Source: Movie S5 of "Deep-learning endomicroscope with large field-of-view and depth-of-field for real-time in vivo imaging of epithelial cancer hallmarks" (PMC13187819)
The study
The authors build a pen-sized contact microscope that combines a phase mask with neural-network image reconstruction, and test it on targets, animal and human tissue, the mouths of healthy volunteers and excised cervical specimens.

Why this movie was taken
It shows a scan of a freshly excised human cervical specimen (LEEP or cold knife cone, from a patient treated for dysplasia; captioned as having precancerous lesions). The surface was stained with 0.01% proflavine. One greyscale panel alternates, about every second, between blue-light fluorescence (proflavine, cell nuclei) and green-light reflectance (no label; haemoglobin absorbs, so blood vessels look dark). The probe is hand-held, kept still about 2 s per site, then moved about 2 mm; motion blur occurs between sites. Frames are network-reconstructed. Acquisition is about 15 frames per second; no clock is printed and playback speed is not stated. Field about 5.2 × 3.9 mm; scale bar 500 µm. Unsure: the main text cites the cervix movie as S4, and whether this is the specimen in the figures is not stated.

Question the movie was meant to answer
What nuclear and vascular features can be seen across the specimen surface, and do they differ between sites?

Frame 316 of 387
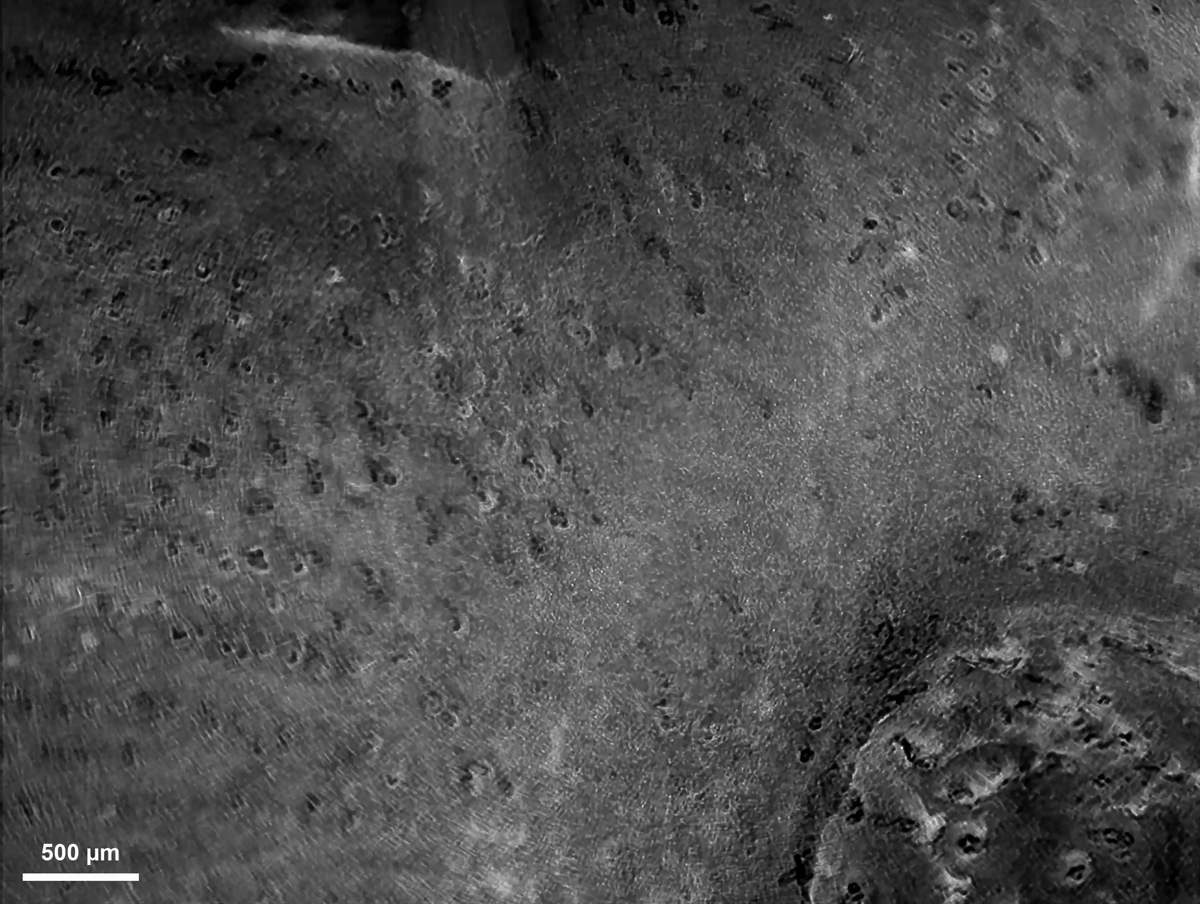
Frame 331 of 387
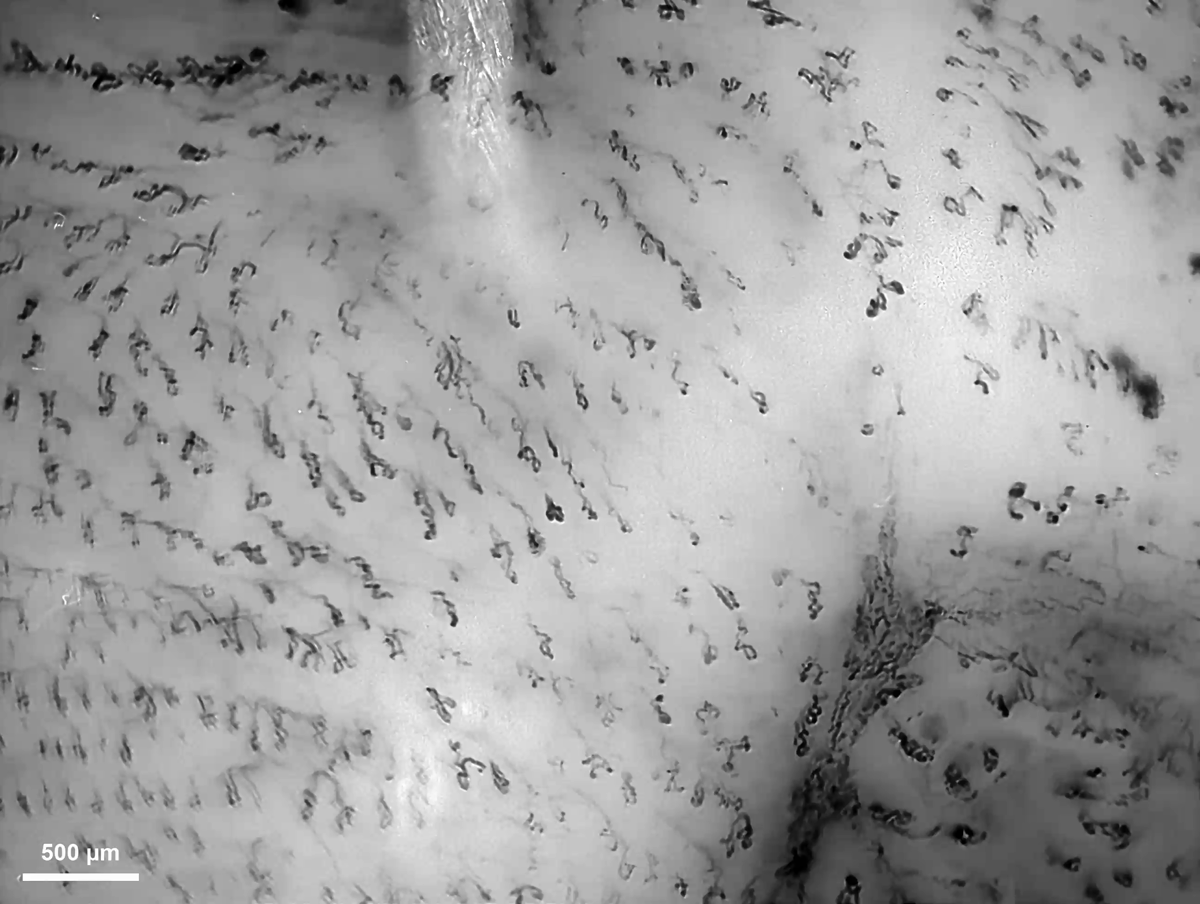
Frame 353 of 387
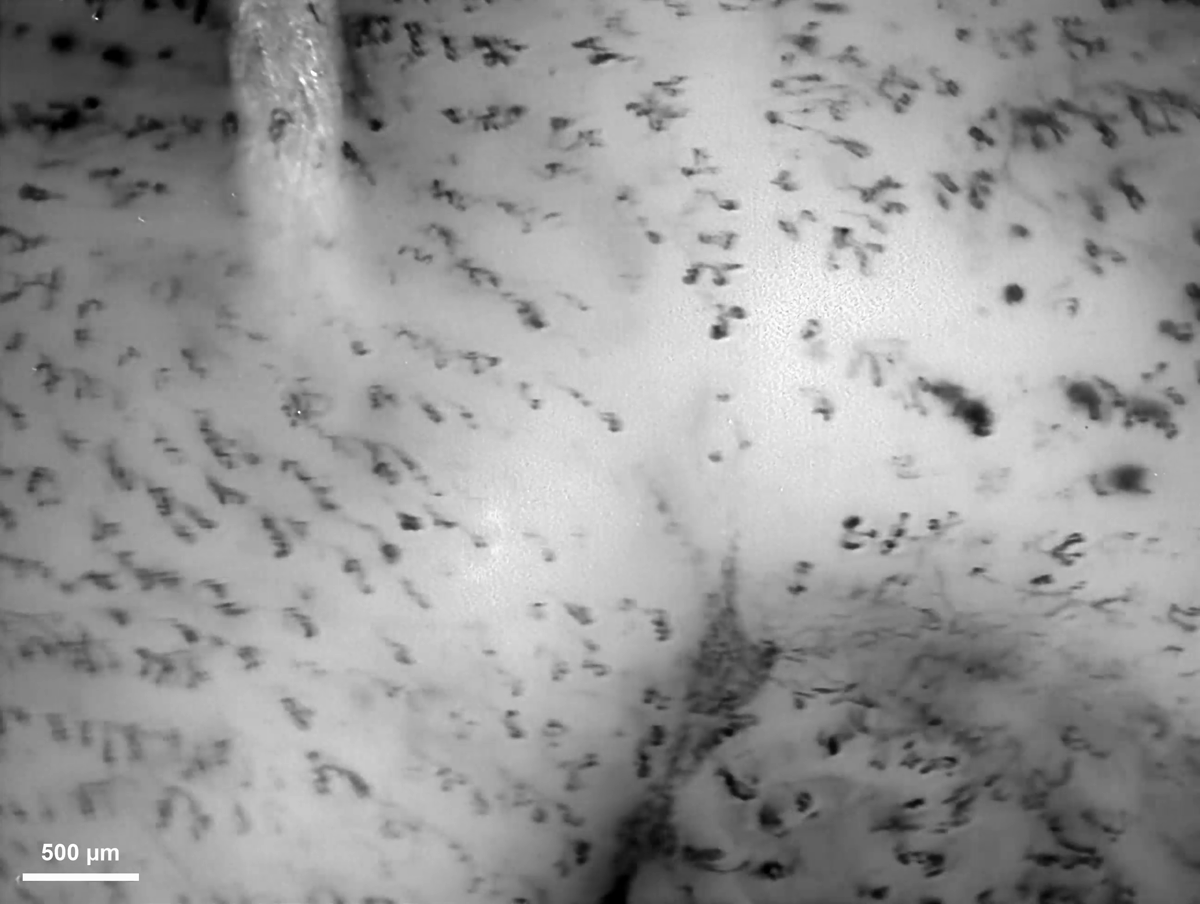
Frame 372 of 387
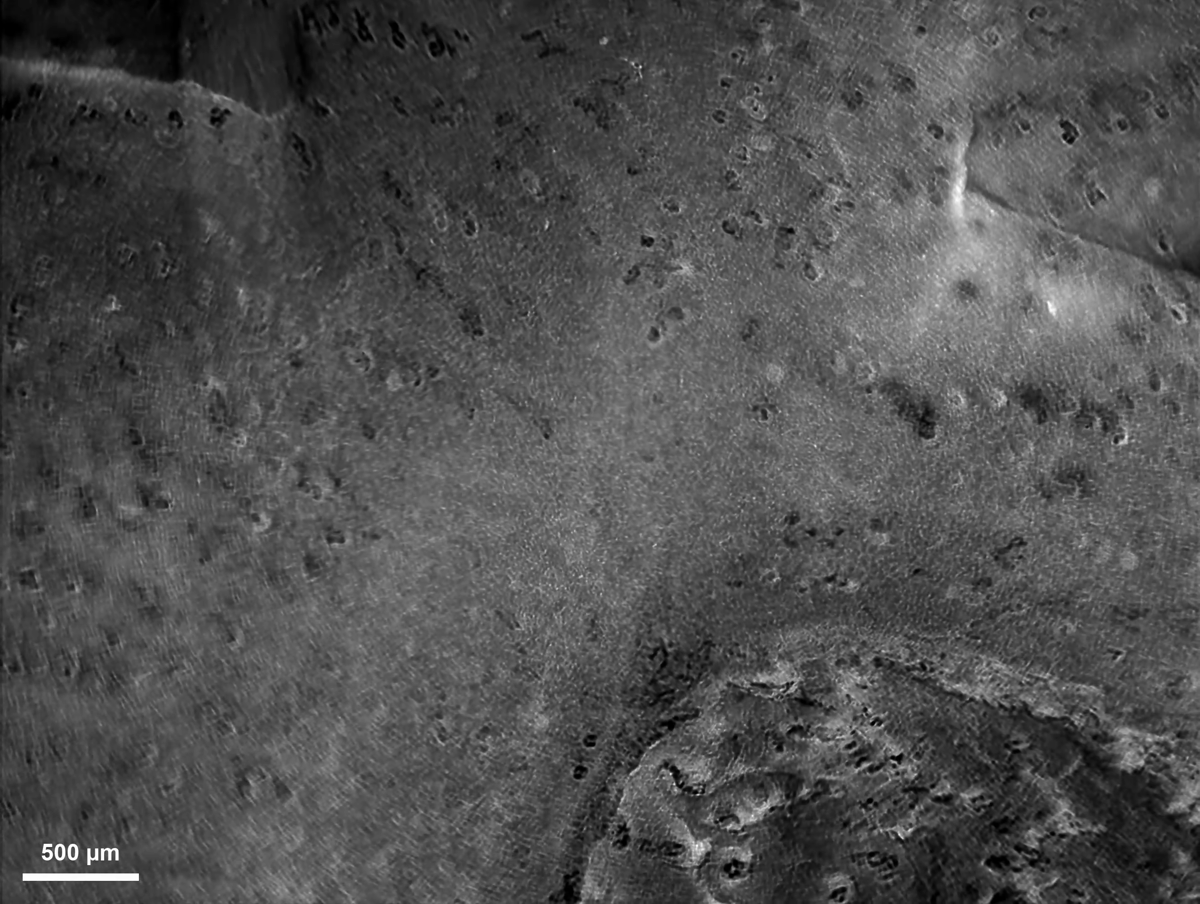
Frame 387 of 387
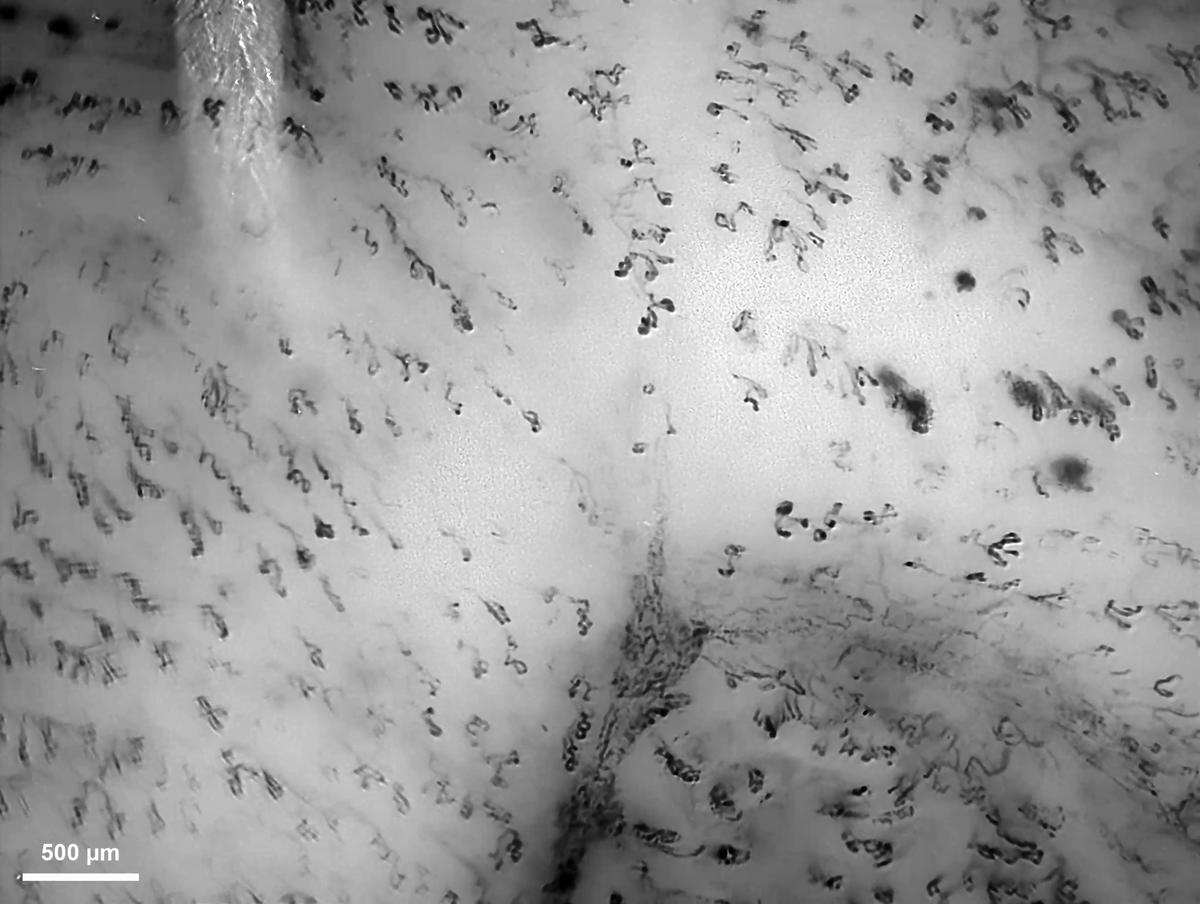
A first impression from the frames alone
A ragged fluorescent rim suggests epithelium peeling from an intact vascular bed. Frames: proflavine shows zones in order, from even grain, through a dimmer band, to a bright frayed rim, to a darker interior with only patchy points. In green light vessels cross the same arc with no matching edge (frames 372-387). Established: poorly attached high-grade epithelium can peel at its edge, and ragged peeling margins are a recognised colposcopic sign, but handling and erosion also strip epithelium. Inference: the covering layer may be lifted or lost while the stroma continues. A margin defined only by comparing the two lights could be a useful readout.

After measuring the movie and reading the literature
Frayed bright rim is probably a natural tissue border
A bright ragged rim on this one cervical specimen is real, but the paper's own figure labels the start of the same arc as the natural border between two kinds of lining, and the green-light picture also darkens across it, so there is no good evidence that the lining is peeling off.

The tests that peeling needs, a height step and a section through the arc, cannot be run on this movie. Everything below comes from one arc in one specimen.

The first reader saw a bright, frayed fluorescent rim around a darker patch and proposed that epithelium is peeling from an intact vascular bed, because green light seemed to show no edge.

The rim is real but uneven. Along 1.3 mm, fluorescence averages 76 outside, 70 in a dimmer band, 91 in the rim and 57 inside. In ten segments, the rim is brighter than both sides in 7; the same pixels in three earlier frames give 1, 3 and 0. At the left end the interior is not darker at all. The order recurs in frames 340-342, where only the left end was in view.

The green claim needs splitting. It is fair that no sharp line matches: the steepest green change lies near the fluorescent edge in only 5 of 10 segments. But the green background darkens from outside to inside in 10 of 10, and more than in any earlier control frame in 10 of 10. One control (frame 222) also darkens, less strongly, with the patch just entering, so shading contributes some of this. Vessels look different too: separate loops outside, fine vessels along the arc, coils and clustered loops inside. Vessel coverage does not mark the edge.

The paper's supplement offers an ordinary explanation. Fig. S9 maps this specimen, and its close-up labelled SCJ, squamocolumnar junction, shows the same triangular mesh, paired loop and bright crescent. That box covers the start of the arc, not the ragged stretch to its right. On the full map, the folded dark patch surrounds the central gap and stands out in both lights. I infer that the arc is the border between thick squamous and thin columnar lining, about 82% likely. There is no histology of this site in Fig. S9.

Why the rim is bright and ragged is untested. Crowded cells, a rounded lip, a fold, trapped mucus, or wear from swabbing before staining are all possible. Local lifting is not excluded. The paper's CIN 3 box is about 6 mm away, though the lesion's extent is not drawn.

The nearest earlier paper opened describes bright columnar cells along folds and sometimes denuded stroma, and warns that columnar, stromal and high-grade tissue look alike. The other movies show only the mouth; neither of two opened shows such a rim in sampled frames.

Verdict: a true but uneven rim, a green image that changes gradually rather than staying the same, and a border the source already names at its start. Peeling is unsupported.

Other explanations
(1) Squamous edge lifted, eroded or swabbed off at or near the SCJ: for, a ragged step with a thin dark line under part of it, a gradual green change, and swabbing before staining; against, green darkens 10/10, interior grain persists, and the one rim patch that could be tracked moved with its neighbours. Attachment is untested. About 15% as main cause, 25% as contributor; not exclusive of the SCJ. (2) A fold or recess: depth or shadow could darken both lights without any change of lining; for, the patch looks folded and control frame 222 is already shaded; against, the vessel look changes. No depth data. About 20% as contributor. (3) Mucus or shed cells holding dye at the step: bright clumps lie further along this margin, though the surface was swabbed and rinsed. About 20% as contributor. (4) Peeling high-grade margin: the paper's CIN 3 box is about 6 mm away, extent not drawn. About 5%. (5) Reconstruction or vignetting: rim recurs at another image position, appears in the stitched map, and controls show far fewer positive segments. About 2% for the rim; some green shading is possible.

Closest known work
PMC13187819 (opened; source): same specimen and adjoining site, labelled SCJ; does not discuss the frayed stretch. PMC8357321 (opened): acriflavine confocal endomicroscopy of the cervix; bright columnar cells along tissue folds, stroma sometimes denuded in the transformation zone, and warning that columnar, stromal and high-grade tissue look alike; small fields, no vessel channel. PMC8223298 and PMC5463115: search openings only, colposcopy terms. Left as new: only a profile of one rim in two lights, with no cause established.

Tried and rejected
Whole-arc averages hid variation, so the arc was recut into 10 segments (an earlier attempt, a check, returned nothing). 'The green edge coincides with the rim' was dropped: 5/10. 'Grain shows the interior is covered' was weakened to 'not shown to be bare'. Floating debris: one rim patch moved with its neighbours; two others had left the view, so this is weak. Vessel alignment and fraction are descriptive, one arc, no null. Arc traced by hand on the fluorescence image, which favours finding the rim-to-interior step. Pixel comparison with Fig. S9 was not run; matched by eye.

